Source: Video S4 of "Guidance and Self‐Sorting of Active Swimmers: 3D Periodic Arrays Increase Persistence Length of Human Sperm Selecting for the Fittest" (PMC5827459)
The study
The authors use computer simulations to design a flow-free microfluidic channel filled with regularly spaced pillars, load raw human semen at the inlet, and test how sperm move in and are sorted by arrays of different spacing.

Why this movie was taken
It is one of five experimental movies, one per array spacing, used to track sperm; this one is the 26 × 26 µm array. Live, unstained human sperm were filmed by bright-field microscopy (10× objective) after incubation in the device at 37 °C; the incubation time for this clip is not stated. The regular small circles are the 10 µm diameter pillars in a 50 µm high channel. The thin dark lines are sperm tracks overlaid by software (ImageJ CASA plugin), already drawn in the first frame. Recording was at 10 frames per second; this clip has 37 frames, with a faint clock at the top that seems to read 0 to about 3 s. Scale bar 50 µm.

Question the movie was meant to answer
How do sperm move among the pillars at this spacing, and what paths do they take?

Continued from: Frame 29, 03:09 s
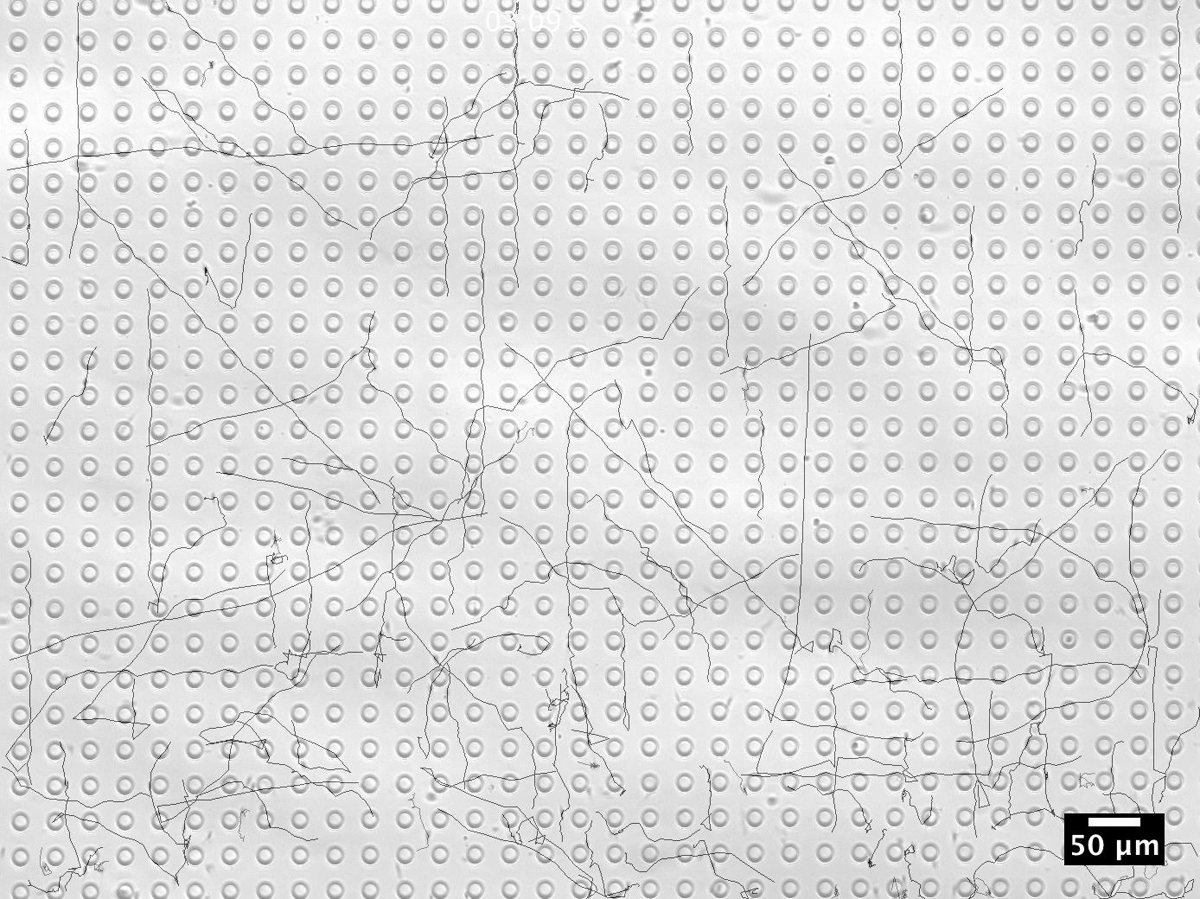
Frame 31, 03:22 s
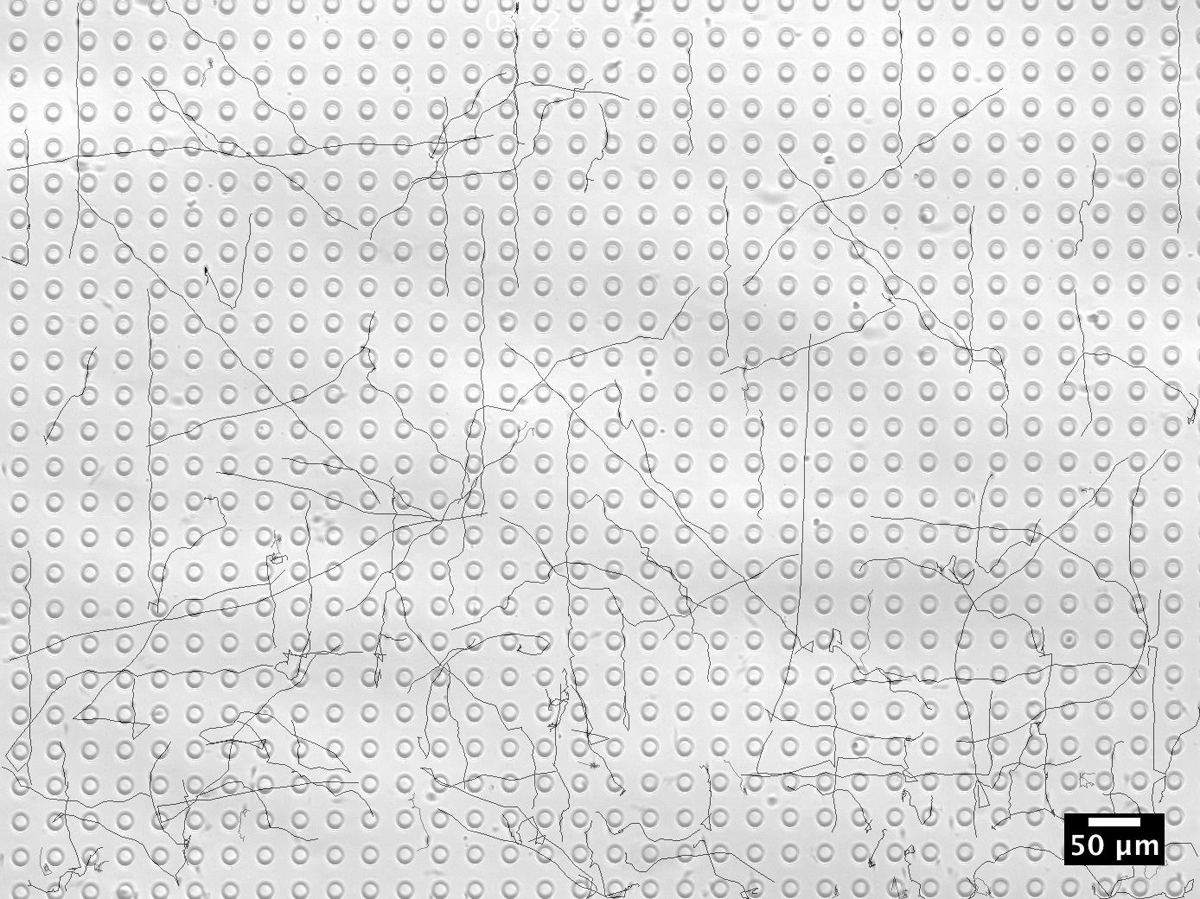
One fast sperm now crosses the left part of the array on an oblique course, its body lying along its direction of travel. It can be followed frame by frame at about 20 µm per 0.1 s, and its position and heading continue the diagonal course of the fast swimmer that entered from the sparse end about two seconds ago. It is therefore probably one cell that has covered hundreds of micrometres nearly straight through the lattice. About 200 µm/s is fast for a human sperm even with a following current, so the frame interval may also be longer than stated.

The sperm that had turned round a pillar tells the other half of the story: after gaining roughly 40 µm upstream it has stopped and no longer advances, its head still pointing against the probable current. Upstream progress near the pillars can evidently be lost as well as gained.

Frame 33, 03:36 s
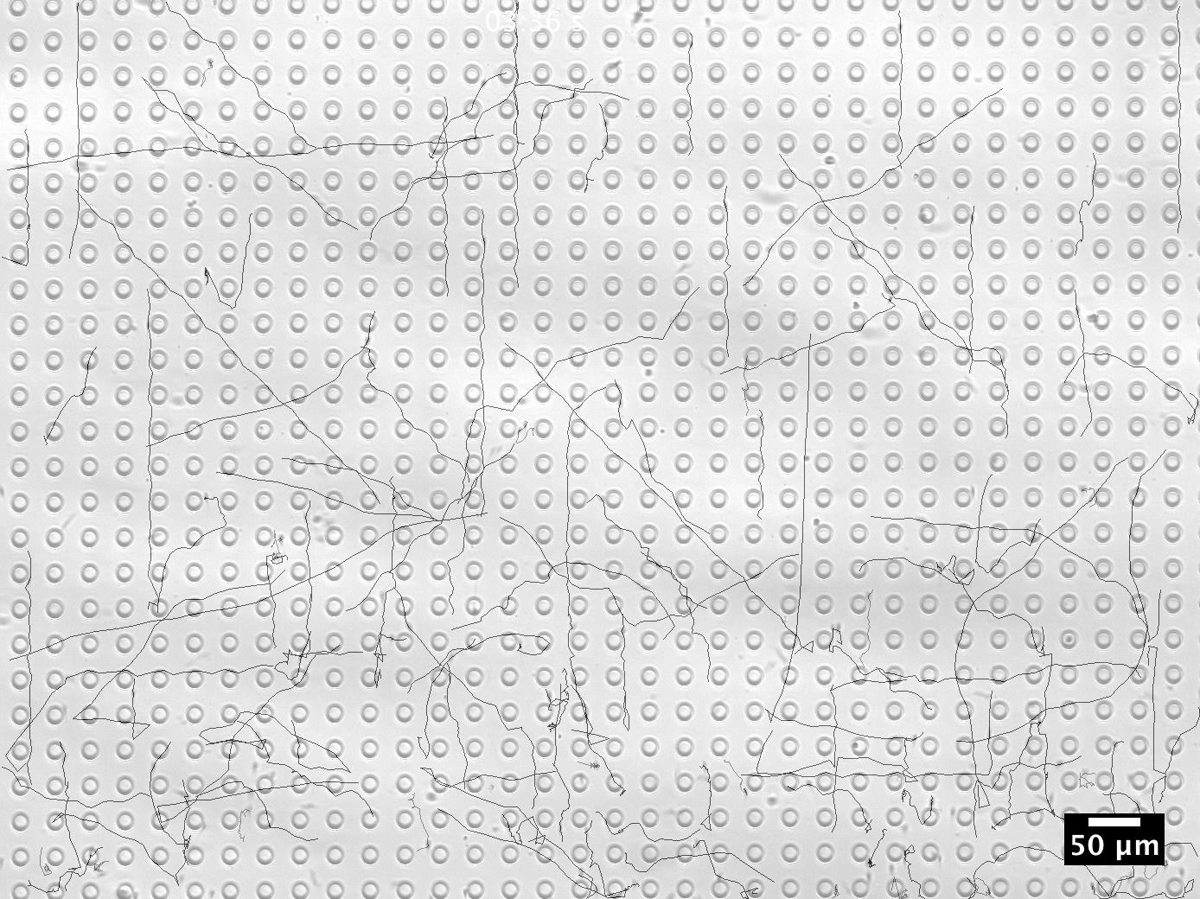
The fast oblique sperm passes between pillars on the left of the array and keeps its heading, travelling about 40 µm in 0.2 s, or roughly 200 µm/s. It thus crosses a lattice diagonal, about 37 µm, in each 0.2 s without slowing. The passage shows that posts at this spacing do not halt such a cell, although it may be swimming at a depth or distance where it barely feels them.

A second fast sperm, a few columns farther into the array, is also moving toward the crowded end and gradually bends toward the first cell's direction. The two are clearly separate. Nearby, a slow climber still works its way up beside its column and the station-holding sperm stays in place, so four cells within a small area show the range of behaviour at one moment.

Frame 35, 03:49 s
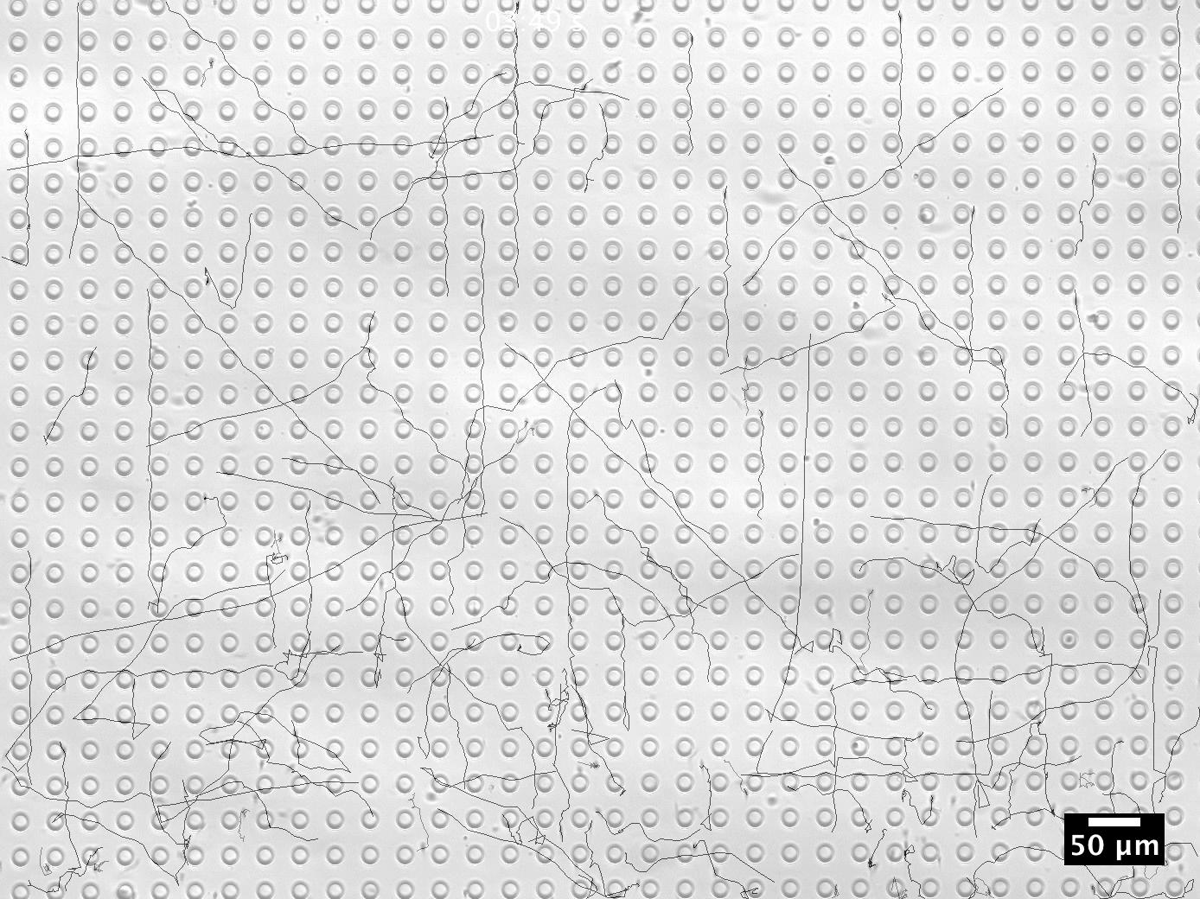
The fast oblique sperm has continued toward the edge of the array, now meeting the column where a slow sperm is climbing. The two images overlap for a moment, yet both carry on along their courses, so they probably pass at different depths or without a strong interaction. The second fast sperm keeps moving through the gaps behind it at a comparable speed. Each is followed from frame to frame, so no impossible jump between distant gaps is needed.

These crossings show that traffic in this channel runs both ways at once. Slow cells beside the posts make headway upstream while fast cells cross the same columns downstream. Because they use the same lanes without blocking each other, crowding seems unlikely to limit movement in this part of the array.

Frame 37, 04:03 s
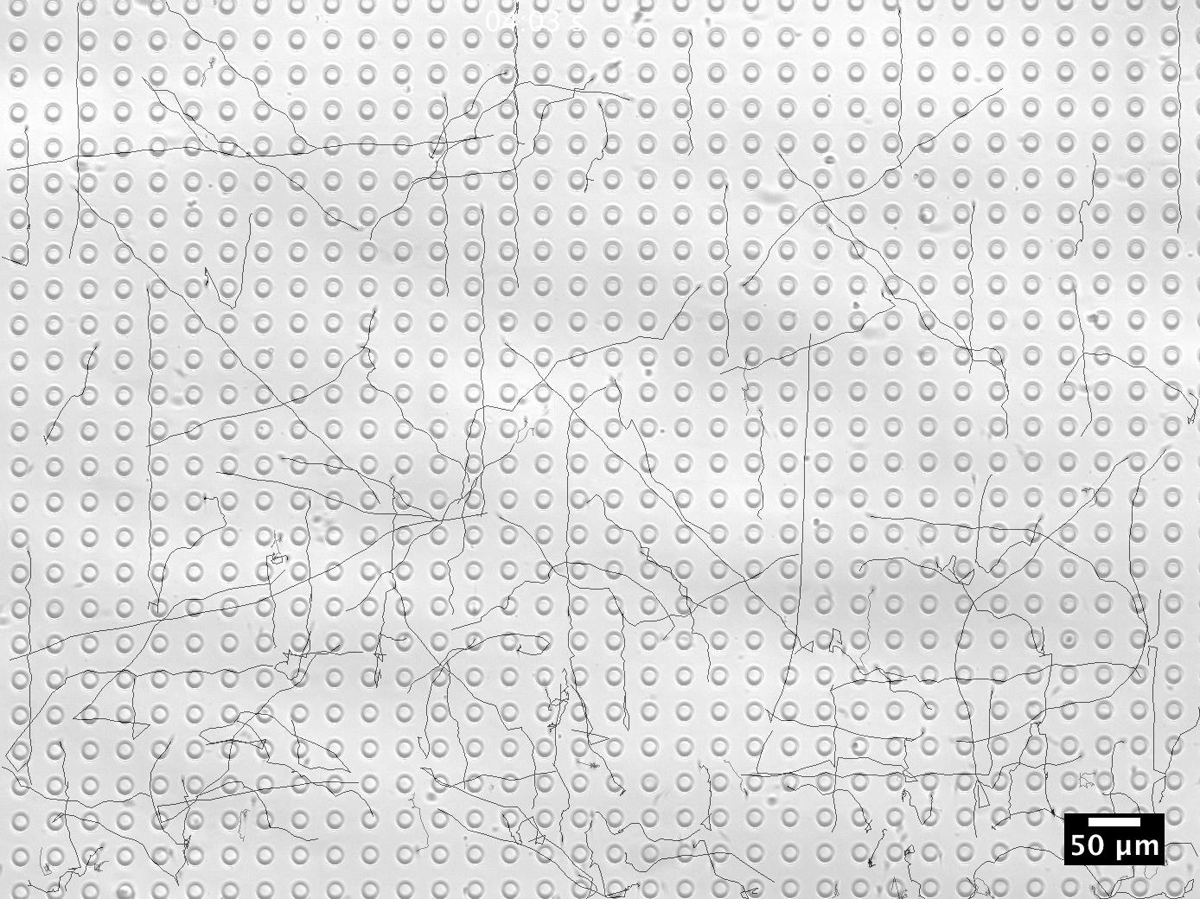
The fast oblique sperm reaches the edge of the field, ending a crossing of roughly half a millimetre in about 2.6 s, while the climber it passed continues upstream. The sperm that had turned round a pillar has slipped downstream again with its head still pointing upstream. The pale cluster has not moved and is non-progressing.

Over the whole movie, slow and fast sperm took opposite directions. Of the cells moving at 20 to 60 µm/s, 88 went upstream and 6 downstream; of those above 110 µm/s, 3 went upstream and 21 downstream. The climbers' heads skirted the pillars, usually about 6 µm from the column's midline. The pillars probably guide these cells by repeated close encounters, while a weak residual current probably sets which way they face and how fast they get on. A pillar-free channel and tracer particles would be needed to separate the two.

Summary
Human sperm swim by dynein-driven bending of a flagellum about 50 µm long. The array's 26 µm is probably the centre-to-centre distance, leaving gaps of about 16 µm that cells pass without squeezing.

Across about 4 s, many sperm could be followed. Slow ones, typically 30 to 50 µm/s, climbed pillar columns from the crowded toward the sparse end, heads weaving around successive posts, usually about 6 µm from the column's midline. Fast, blurred ones, up to about 200 µm/s if frames are 0.1 s apart, ran mostly the other way along columns and diagonals; one seen from about 01:00 crossed roughly half a millimetre and left near 03:56. A sperm pointing upstream slid tail-first until about 02:01, stalled beside a pillar, turned round it by 02:42, swam upstream and later slipped back. Row swimmers pointed partly upstream of their paths. A weak residual current of a few tens of micrometres per second probably explains these drifts. A pale cluster never moved.

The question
The movie answers well for paths. Sperm at this spacing move freely but take lattice-related routes: slow cells climb columns beside the posts, fast cells use columns, rows and 45° lanes, and a few turn sharply, hold station or drift. Of cells at 20 to 60 µm/s, 88 went upstream and 6 downstream; above 110 µm/s, 3 and 21. The drawn tracks mostly follow cells visible in this clip, although some sharp straight legs probably join different cells. Climbers almost never overlie a pillar, so the posts evidently confine and probably guide them. Row and oblique swimmers do cross pillar outlines, perhaps at another depth. Touch is not resolved, and sorting efficiency cannot be judged without the inlet's position and a pillar-free control.

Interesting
First, the channel is described as flow-free, yet sperm appear to feel a current: one slid tail-first, and row swimmers tilted by about 15 to 20° toward the same side whichever way they went. The 22 µm array shows a similar tilt. Human sperm turn upstream near walls in other work (PMC4031982, PMC4804285), so rheotaxis may help drive the climbing. I am fairly confident of the drift, less of its source. Tracer beads and levelled reservoirs would test it.

Second, most climbers here kept to the same side of their columns, but the other arrays show no consistent side, so I would not yet credit a chiral beat. A dotted wall that holds upstream swimmers is likelier. Confidence is moderate; filming at several hundred frames per second with visible flagella would show contact.

Third, one sperm turned from a backward slide to forward swimming round a pillar as a fast cell swept past. Shelter behind the post, leverage against it or a hydrodynamic nudge could explain it. Confidence in the turn is high, in its cause low. Repeated encounters with known flow, and imaging at different depths, would separate these.

